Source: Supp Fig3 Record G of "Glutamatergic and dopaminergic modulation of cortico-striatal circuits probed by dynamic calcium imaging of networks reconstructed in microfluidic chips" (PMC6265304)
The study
The authors grow embryonic mouse (C57BL6N, E14) cortical and striatal neurons in separate chambers of a microfluidic chip, so that cortical axons grow through one-way microchannels onto the striatal neurons. They record calcium activity and test how glutamate and dopamine drugs act on the network.

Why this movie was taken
It belongs to a pair of records (F and G) cited for 10 µM dopamine perfused into the striatal chamber while the cortical chamber is stimulated with bicuculline, 4-AP and nimodipine. G is probably the dopamine record and F its comparison, but the text does not say which is which. Cells are about 18-19 days in vitro and loaded with Fluo-4 AM, a dye that brightens when calcium rises. Epifluorescence, 5X objective, one image every 500 ms in the methods; playback timing and scale of this file are not given. The frames are a small single field in false colour (dark blue low, yellow-white high); the chamber shown is not labelled.

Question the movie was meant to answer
What is the calcium activity of individual cells over time in this condition, and how do the cells' signals relate to one another?

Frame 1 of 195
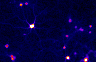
This is a sparse culture of embryonic mouse neurons, about 18-19 days in vitro, from a two-chamber network in which cortical axons grow through one-way channels onto striatal neurons. In such networks cortical axons release glutamate, AMPA and NMDA receptors depolarise the target cell, and calcium enters through NMDA receptors and voltage-gated channels. Fluo-4 reports that rise, then dims over seconds as pumps and exchangers clear the calcium. Most striatal neurons are GABAergic, and dopamine tunes their excitability through D1 receptors (generally raising cAMP) and D2 receptors (lowering it). In the cortical chamber, bicuculline removes GABA-A inhibition and 4-AP blocks potassium channels to promote firing, while nimodipine blocks L-type calcium channels. The test is whether dopamine changes how striatal cells respond to this drive, although this field's chamber and drug condition are not confirmed.

At the start, one large multipolar neuron has a very bright soma, and its branching dendrites are faintly traced by dye. Two other somata are similarly bright, while the remaining small, round bodies are dimmer and mostly lack visible processes; some may be glia or dying cells. The bright cells may be caught in a calcium transient, but heavier dye loading or a thicker soma would look the same, so only change over time can show which cells are active.

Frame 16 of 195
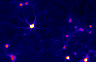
The network fires a shared calcium event at the end of this interval. Before it, the isolated cell on the left and the cell cluster below it dim quickly by frame 6, then stay low through frame 13, so the recording probably opened on the falling phase of an earlier transient, as calcium was cleared. By frame 16 the isolated cell has jumped above its starting level, the cluster has partly recovered and its processes show, and the large neuron's dendrites and the neurites on the opposite side are brighter too. If each frame is 500 ms, this rise took at most about 1.5 s.

Fast rise and slower fall fit a burst of spikes opening voltage-gated and NMDA-receptor channels. Near-coincidence across separated cells suggests common synaptic drive, perhaps cortical, though local spread is possible at this sampling. The large neuron's soma is saturated, so only its dendrites reveal its participation. Several small round bodies barely change, which suggests they are silent neurons, glia or dying cells.

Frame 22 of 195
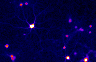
The shared event that began by frame 16 builds for a few more frames and then decays, probably because firing continued beyond a single volley. The isolated cell on the left climbs to a plateau over frames 18-20, while the upper cell of the cluster below it peaks at frame 20. Both are dimming by frame 22. The neurite bundle on the opposite side weakens at frame 18, brightens again at 19-20 as the small soma at its lower end lights up, then fades once more. This suggests a second volley arriving before somatic calcium from the first was cleared, so the somata summed the two. In disinhibited cortical cultures, network spikes often come in series about 1 s apart (PMC3795681).

The event does not reach everyone. The bright soma above the large neuron hardly changes, although it was losing calcium when the recording opened, while its neighbour and a round soma near the opposite field edge rise only weakly.

By frame 22 the neurites are nearly dark while the active somata remain raised. Thin processes have more membrane per volume, so pumps and exchangers probably empty them faster. The different peak times and uneven participation fit shared drive with cell-specific thresholds and clearance, but do not establish who drives whom.

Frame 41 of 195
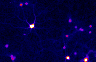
The network falls quiet after the shared burst, and its active cells clear their calcium. The isolated cell on the left loses most of its signal by about frame 31, then declines only slightly to frame 41, a decay time of about 2 s at 500 ms per frame. The upper cell of the cluster below it and the small soma on the opposite side clear somewhat faster. The slowing is expected as calcium nears rest: membrane pumps and exchangers and uptake into the ER have less to remove, and Fluo-4's own buffering prolongs the tail.

No new somatic rise appears, so the drive has paused, probably because synapses are depressed and calcium-activated potassium currents hold cells below threshold. The large neuron's finer dendrites are back near rest, supporting its participation. The two other very bright somata stay at the top of the display range, so their steadiness says nothing about their activity: a transient in either would be hidden.

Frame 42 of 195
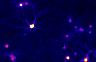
The network fires again: within one frame, at most about 0.5 s at the stated rate, calcium jumps in cells across the field. The isolated cell on the left, both cells of the cluster below it and the bright soma above the large neuron all brighten sharply, with a smaller rise in that soma's neighbour. The soma above the large neuron now gives the strongest response in the field, having barely moved in the previous burst, so a cell can sit out one burst and fire fully in the next. The large neuron's dendrites light up far from its saturated soma, and so do the neurites linking cells on the opposite side.

Such a sudden, widespread onset fits a synaptically driven burst, with back-propagating spikes and synaptic input probably both loading the dendrites. It weakens the earlier idea of local spread, since glial calcium waves typically take seconds to cross such distances, though one frame cannot show who fired first. The burst comes about 13 s after the previous one began, consistent with recovery from synaptic depression and after-hyperpolarisation.

The small soma below the opposite neurites has barely risen; it also lagged last time. Several round bodies again do not respond.

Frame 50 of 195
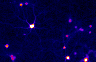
The burst unfolds in two phases, with cells leaving it at different times. The soma above the large neuron peaks at once and is already declining by frame 44, while the isolated cell on the left keeps building to a plateau near frames 45-47. The small soma below the opposite neurites stays low until frame 45, jumps at 46, peaks at about 48 and is falling by 50. Several processes converging on it brighten as it jumps and fade by 49, so they are probably its own dendrites, loaded by synaptic input and back-propagating spikes.

Its lag, about 2 s at 500 ms per frame, resembles that in the previous event, which suggests a reproducible firing sequence. A second volley, strengthening the upper cluster cell too, probably carries it past threshold; slow summation of input or delayed release from inhibition could do the same. The round soma beside these neurites stays flat, so mere proximity to active processes does not recruit it.

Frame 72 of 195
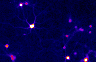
The network completes another quiet period, then fires a third shared burst on nearly the same schedule. Through frame 70 the isolated cell on the left, the cluster below it and the small soma under the opposite neurites clear their calcium, with most of the fall over by about frame 61. At frame 71 calcium jumps in the soma above the large neuron and begins to rise in the isolated cell and both cluster cells; by 72 that soma shows the strongest signal, its neighbour has risen slightly, and its short processes, the large neuron's dendrites and the opposite neurites also brighten.

The small soma under those neurites remains low, consistent with its late recruitment before. Onsets are now about 13 and 14.5 s apart at 500 ms per frame, suggesting a network rhythm probably paced by recovery from synaptic depression and after-hyperpolarisation. If this is the striatal chamber, its mainly GABAergic cells probably inherit the rhythm from cortical axons: in similar chips, cortical stimulation with the same three drugs drove synchronous oscillations in both chambers (PMC6072786). A cortical culture could generate it through recurrent excitation. The timing alone does not reveal a dopamine effect.

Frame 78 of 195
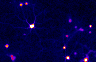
The burst again recruits cells in sequence, and its second phase now brings in a cell that had risen only faintly in the earlier bursts. The neighbour of the soma above the large neuron jumps at frame 73, just as that soma begins to fall. The small soma below the opposite neurites starts rising at 74 and is near its peak at 76-77, late for a third time, which supports a reproducible firing order.

At frame 75 the upper cluster cell strengthens, the neurites brighten, and a round soma near the field edge lights up abruptly, with fine processes briefly visible beside it at 75-76. These changes fit a second volley. The edge soma's rise is about five times its faint response in the first burst and far above that in the second, so it is probably a neuron whose input had mostly stayed below firing threshold. At least one of the small round bodies is therefore not glial or dying.

By 78 the neurites have largely faded while both late somata remain bright. Varying synaptic drive or release from inhibition could explain the new recruitment; dopamine could contribute, but one event cannot show it.

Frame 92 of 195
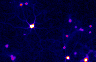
The network is silent again, and each active cell clears its calcium at its own pace. No soma brightens in this interval, about 7 s at 500 ms per frame. The small soma below the opposite neurites loses most of its signal by frame 83, while the isolated cell on the left falls more gradually, until about frame 90. Smaller volume, a lighter calcium load or stronger extrusion could each explain the faster decay.

The newly recruited edge soma also dims, mostly by frame 83 and then slowly. Its recovery supports a single transient in a viable neuron, rather than lasting calcium overload or membrane failure. The brighter soma above the large neuron peaked earlier yet stays relatively bright at frame 92, so part of its signal is probably resting dye fluorescence.

The large neuron's dendrites change little, having probably emptied already. About 10 s after the third onset, continued silence still fits the 13-15 s rhythm.

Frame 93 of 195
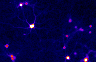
The network fires a fourth shared burst, with calcium jumping within one frame in the isolated cell on the left, both cluster cells below it and the bright soma above the large neuron. The upper cluster cell's processes and the large neuron's proximal dendrites brighten as well, so calcium is probably entering the dendrites through synaptic input and back-propagating spikes. The opposite neurites brighten less.

These cells also rose early in the previous two bursts, which suggests a strongly coupled early-responding group. The small soma below the opposite neurites and the previously recruited edge soma have not clearly risen, so the late group is again absent at onset. The neighbour of the bright soma rises slightly.

This burst comes about 11 s after the third at 500 ms per frame, so the 13-15 s rhythm I proposed was too regular. Recovery from synaptic depression and after-hyperpolarisation probably sets when firing becomes possible, with chance spiking or fresh input triggering it; irregular intervals set by fatigue plus chance are known from disinhibited cortical cultures (PMC3795681). One shorter interval cannot reveal a drug effect.

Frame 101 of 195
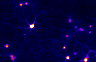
The fourth burst runs through the same firing order as before, even though it followed a shorter pause, so the late cells' delay is probably set by circuit wiring and cell excitability rather than by rest time. The bright soma above the large neuron is highest at frames 93-94 and falling by 96, when its neighbour has already jumped. Both cluster cells climb to a peak at 96, well above their response in any earlier burst, and then fall; the isolated cell builds to its usual plateau by 97-98. The cluster therefore receives unusually strong or prolonged drive this time, while the isolated cell does not respond more than before.

The small soma below the opposite neurites begins rising by 96 and leaps at 97, about 2 s after onset at 500 ms per frame, its fourth late recruitment. Its converging processes brighten from 96, and another on its far side shows at 97-98, supporting the view that these are its own dendrites. Synaptic input probably loads them before the soma fires strongly. By 100 they have nearly emptied, while the soma dims more slowly.

The edge soma recruited in the third burst stays almost flat, so its participation is unreliable and probably near threshold.

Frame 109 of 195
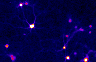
The network fires a fifth burst with a different recruitment pattern, only about 7.5 s after the fourth began at 500 ms per frame. Active cells clear calcium through frame 107. At 108 the soma above the large neuron brightens first, and the large neuron's upper dendrites strengthen.

At 109 the small soma below the opposite neurites leaps, about 0.5 s after that first visible rise, compared with about 2 s before. Its converging processes faintly brighten at 108 and then light up along their length, with the far-side process at 109, consistent with synaptic input followed by back-propagating spikes. The isolated cell has not finished clearing calcium from the fourth burst and climbs from this raised level, while the cluster responds far less than it did in the fourth burst.

The firing order is therefore not fixed by wiring, as I suggested. The burst may have started elsewhere, or synapses onto the cluster may still be depressed while residual excitation primed the late cell. The edge soma stays flat, and no drug effect can be assigned.

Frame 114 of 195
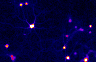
The fifth burst gains a second phase that brings in the late cells, including the edge soma that had fired only in the third burst. That soma rises slightly at frame 111, leaps at 112, about 2 s after onset at 500 ms per frame, and peaks near 113, with faint processes visible beside it. The opposite neurites strengthen again at 112, as does the upper cluster cell across the field, so a second shared synaptic volley probably carried the edge soma past threshold. In both its recruitments it fired with such a volley, which supports a viable, near-threshold neuron needing summed input.

The neighbour of the soma above the large neuron jumps only at 113, after the edge soma; in the third burst it led. This further weakens a fixed firing order. The soma above the large neuron is already clearing calcium, and the neurites have faded by 114. The round soma beside them stays flat. Fluctuating excitation could explain the recruitment without dopamine.

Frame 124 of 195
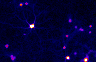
The network goes quiet after the fifth burst, and its cells clear their calcium with no new somatic rise. The neighbour of the soma above the large neuron, which jumped only at frame 113, loses most of its signal by about 119, some 3 s at 500 ms per frame. The edge soma falls over a similar time, its second full recovery, which again argues against calcium overload.

The small soma below the opposite neurites and the isolated cell clear more slowly than they used to. The small soma falls steadily from about frame 114 with a decay time near 3 s, roughly twice that after the first two bursts; its core is at the display ceiling until 116, which hides the start of the fall. The isolated cell, which rose to its usual peak, now decays with a time of almost 4 s instead of about 2 s. The neighbour and the upper cluster cell have not slowed, so dye or temperature drift is an unlikely cause; these two cells may keep firing at a low rate after the burst, or their pumps and stores may be loaded by repeated activity.

By frame 124 the fifth burst is about 8 s old, so this silence has already outlasted the 7.5 s gap before it. That short gap was therefore not the start of a steady faster rhythm; the two-phase burst has probably left synapses depressed and after-hyperpolarising currents active.

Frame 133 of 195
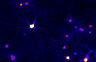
The network stays silent, about 4.5 s more at 500 ms per frame, while its cells finish clearing calcium from the fifth burst. Only the isolated cell on the left still dims noticeably, a slow tail probably set by weak extrusion near resting calcium and by the dye's own buffering. The cluster, the edge soma and the pair above the large neuron are nearly steady, and the small soma below the opposite neurites sinks only slightly. The large neuron's dendrites merely flicker, so their remaining trace is probably resting dye.

By frame 133 the fifth burst is about 12.5 s old, within the earlier range of gaps. Somatic calcium settled several seconds before this without triggering a burst, so its clearance alone does not appear to release the next one. Synaptic recovery may still be incomplete, or the cells may be ready and waiting for a chance spike or fresh input; calcium imaging cannot separate these.

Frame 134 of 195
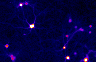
The network ends its roughly 13 s silence with a sixth burst, which recruits the usual early cells and the usually late cell within one frame, at most about 0.5 s at the stated rate. The isolated cell on the left and the soma above the large neuron rise sharply, and both cluster cells rise more modestly, with proximal processes brightening on several cells. The small soma below the opposite neurites jumps in the same frame. Its long process lights up as far as a pair of somata that barely change, so this is probably the small cell's own dendrite carrying synaptic and back-propagating spike calcium.

This soma lagged by about 2 s in the first four bursts, so its delay is not intrinsic. Its early firing after a full rest also weakens my idea that residual excitation primed it in the fifth burst; a shifted initiation site or strengthened input is likelier. The cluster's first rise remains much smaller than in the fourth burst despite this long rest, so short-lived synaptic depression alone does not explain its weaker response. The edge soma remains flat.

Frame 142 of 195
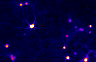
The sixth burst continues into a second phase that recruits two late cells. The soma above the large neuron is already clearing calcium by frame 137, when the edge soma begins a clear rise. That soma leaps at 138, about 2 s after onset at 500 ms per frame, stays near its peak from 139 to 141, and dims by 142. The neighbour of the soma above the large neuron jumps at 138 too, but is falling by 141. The isolated cell plateaus over 137-139, and one cluster cell strengthens at 139, consistent with a second synaptic volley.

Fine processes beside the edge soma brighten from 137, before its peak, and reach toward the pair of somata where the long process ends. They are probably the edge cell's dendrites receiving input, but they could also continue that long process, so I assigned it too firmly to the small cell.

The edge soma has now joined three of the last four bursts. Stronger drive or rising excitability could explain this; dopamine is possible, but untested here.

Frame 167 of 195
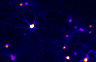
The network clears the sixth burst's calcium, then fires a smaller seventh, which begins at frame 156, about 11 s after the sixth began at 500 ms per frame. The isolated cell on the left and the small soma below the opposite neurites rise together from the first frame and strongly, the upper cluster cell climbs only modestly to about 161, and the soma above the large neuron does not respond, as in the first burst. It fired fully in the five bursts between, so its participation is close to all-or-none. The large neuron's dendrites still brighten, so the burst is shared even though that soma is missing.

The neighbour of that soma also stays flat, and the edge soma shows only a slight bump at 159. This burst probably lacked a strong second volley, which fits the idea that both need summed input. The edge soma's near-failure also argues against steadily rising excitability.

The long process lights up at 157-159 with the small soma while the edge soma stays low, which favours my first reading that it belongs to the small cell, though a passing axon remains possible. By 167 it has faded and both active somata are clearing calcium; the isolated cell's decay now takes about 5 s, slower again than after the fifth burst.

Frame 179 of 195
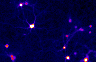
The network recovers from the weak seventh burst and fires an eighth, which starts with a slight rise at frame 178 and jumps at 179, about 11 s after the seventh began at 500 ms per frame. Until then the isolated cell on the left and the small soma below the opposite neurites steadily clear calcium, and no soma fires.

By 179 the soma above the large neuron, absent last time, and the cluster, weak last time, rise strongly, with processes brightening beside them. Their earlier failure was therefore probably reduced drive or temporary synaptic depression rather than lost excitability. The isolated cell is rising again too, from calcium it had not quite cleared.

The small soma again fires within about 0.5 s of onset, so its early recruitment has persisted since the fifth burst. Its long process and the process on its far side light up while the edge soma stays flat, further favouring its own dendrites. A late phase could still recruit the edge cell. Input strengthening or a shifted initiation site could explain the change without dopamine.

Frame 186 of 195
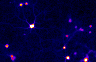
The eighth burst runs on into a selective second phase, then its cells begin clearing calcium. The neighbour of the soma above the large neuron jumps at frame 180 and stays high through about 183, while that soma itself dims from 181. The upper cluster cell strengthens over 181-183, yet the lower one does not, so the later drive reaches some cells and spares others even within a cluster. The isolated cell builds to a plateau by about 183, at the same peak it has reached in earlier bursts.

The edge soma stays flat throughout, as it nearly did in the fourth burst, when this same neighbour also fired without it. My suggestion that both cells depend on one strong second volley was therefore too simple; they probably receive partly different inputs or have different thresholds.

The small soma's long process and far-side process largely fade by 186 while its soma remains raised, again consistent with faster calcium clearance from thin processes. Uneven recruitment alone cannot reveal dopamine's effect.

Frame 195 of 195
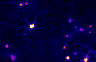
The network falls silent after the eighth burst, and its cells clear their calcium without a new rise. The upper cluster cell loses most of its signal by frame 189, and the small soma below the opposite neurites and the neighbour of the soma above the large neuron do so by about 191. The isolated cell is still dimming at 195. It has reached much the same peak in every burst, but its decay time has lengthened steadily from about 2 s after the first to about 7 s now, so a heavier calcium load is not the likely reason. Slowing extrusion or uptake, or low-rate firing that outlasts the burst, are likelier. The small soma has slowed too, from about 1 s to about 4 s, whereas the upper cluster cell and the neighbour still clear in about 2 s, so the change belongs to particular cells.

The recording ends about 8.5 s after this burst began at 500 ms per frame, too early to call the silence unusual. Across eight bursts, 7.5-14.5 s apart, cells share network-wide events but differ in timing, strength and participation. This fits common synaptic drive filtered by each cell's inputs and threshold. Synchrony does not show who drives whom, and this record alone does not resolve dopamine's effect.

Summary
This neuronal network alternates shared bursts of calcium entry with silence. Spikes and synaptic input probably open voltage-gated and NMDA-receptor channels, brightening Fluo-4, and pumps and exchangers then clear the calcium. The recording seems to open as an earlier transient fades. Eight bursts follow, beginning near frames 16, 42, 71, 93, 108, 134, 156 and 178, or about 8, 21, 35, 46, 54, 67, 78 and 89 s at the assumed 500 ms per frame. Gaps range from about 7.5 to 14.5 s, probably reflecting synaptic recovery and adaptation plus chance or fresh input, as in disinhibited cortical cultures (PMC3795681). Many bursts have a second phase 1-3 s after onset that strengthens some cells and recruits others. Thin processes empty before somata, which clear over several seconds. The small soma below the opposite neurites fires late in the first four bursts, then near onset in the last four. Two cells clear calcium more and more slowly as the record goes on. By frame 195 activity has subsided, without lasting calcium overload in the responsive cells.

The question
The movie answers partly. It clearly shows individual transients and their shared timing: frames 41-42 and 133-134 capture near-simultaneous rises in separated cells. It also shows that cells are not interchangeable. Frames 42-48 show late recruitment, 108-113 a changed order, 137-141 selective second-phase firing, and 156-163 a burst that omits some cells. Several round bodies never visibly respond, while the saturated somata of the large neuron and of two other cells hide any activity of their own. Common synaptic drive is the likeliest link, but half-second sampling cannot establish who drives whom.

The comparison record, F, shows the same field. There twelve bursts come about 5.5-12.5 s apart at the same assumed rate, and the cluster, the neighbour of the soma above the large neuron and the edge soma join every one. In G bursts are sparser (mean gap about 11.6 s against 8.9 s) and recruitment is patchier. If G is the dopamine record this would fit weaker drive onto some striatal cells, but neither drug order nor chamber is labelled, and one pair cannot separate dopamine from drift over time.

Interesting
First, calcium clearance slows in particular cells. The isolated cell reaches the same peak in every burst, yet its decay time rises steadily from about 2 s to about 7 s; the small soma goes from about 1 s to 4 s. The upper cluster cell and the neighbour do not slow, and in F the isolated cell keeps a decay near 2 s throughout. The measurement is solid; the cause could be slower extrusion or low-rate firing after each burst. Patch-clamp recording during the tails would separate these, and dopamine washout or receptor blockers would test whether the drug is involved.

Second, the small soma below the opposite neurites shifts from about 1.5-2 s late to within about 0.5 s of onset from the fifth burst (108-109, 134, 156, 178-179). Its inputs may have strengthened, or bursts may start elsewhere. The shift is clear, its cause uncertain. Faster imaging with whole-cell recording, in longer baseline and drug periods, would test this.

Third, some cells take part almost all-or-none. The soma above the large neuron is silent in bursts one and seven but fires strongly in the other six, and the edge soma fires strongly only in three, five and six, with at most weak rises otherwise. They may be near threshold or receive distinct inputs. I am confident of the selectivity, less so of the mechanism. Graded cortical stimulation with recording of their synaptic currents and thresholds could separate these.

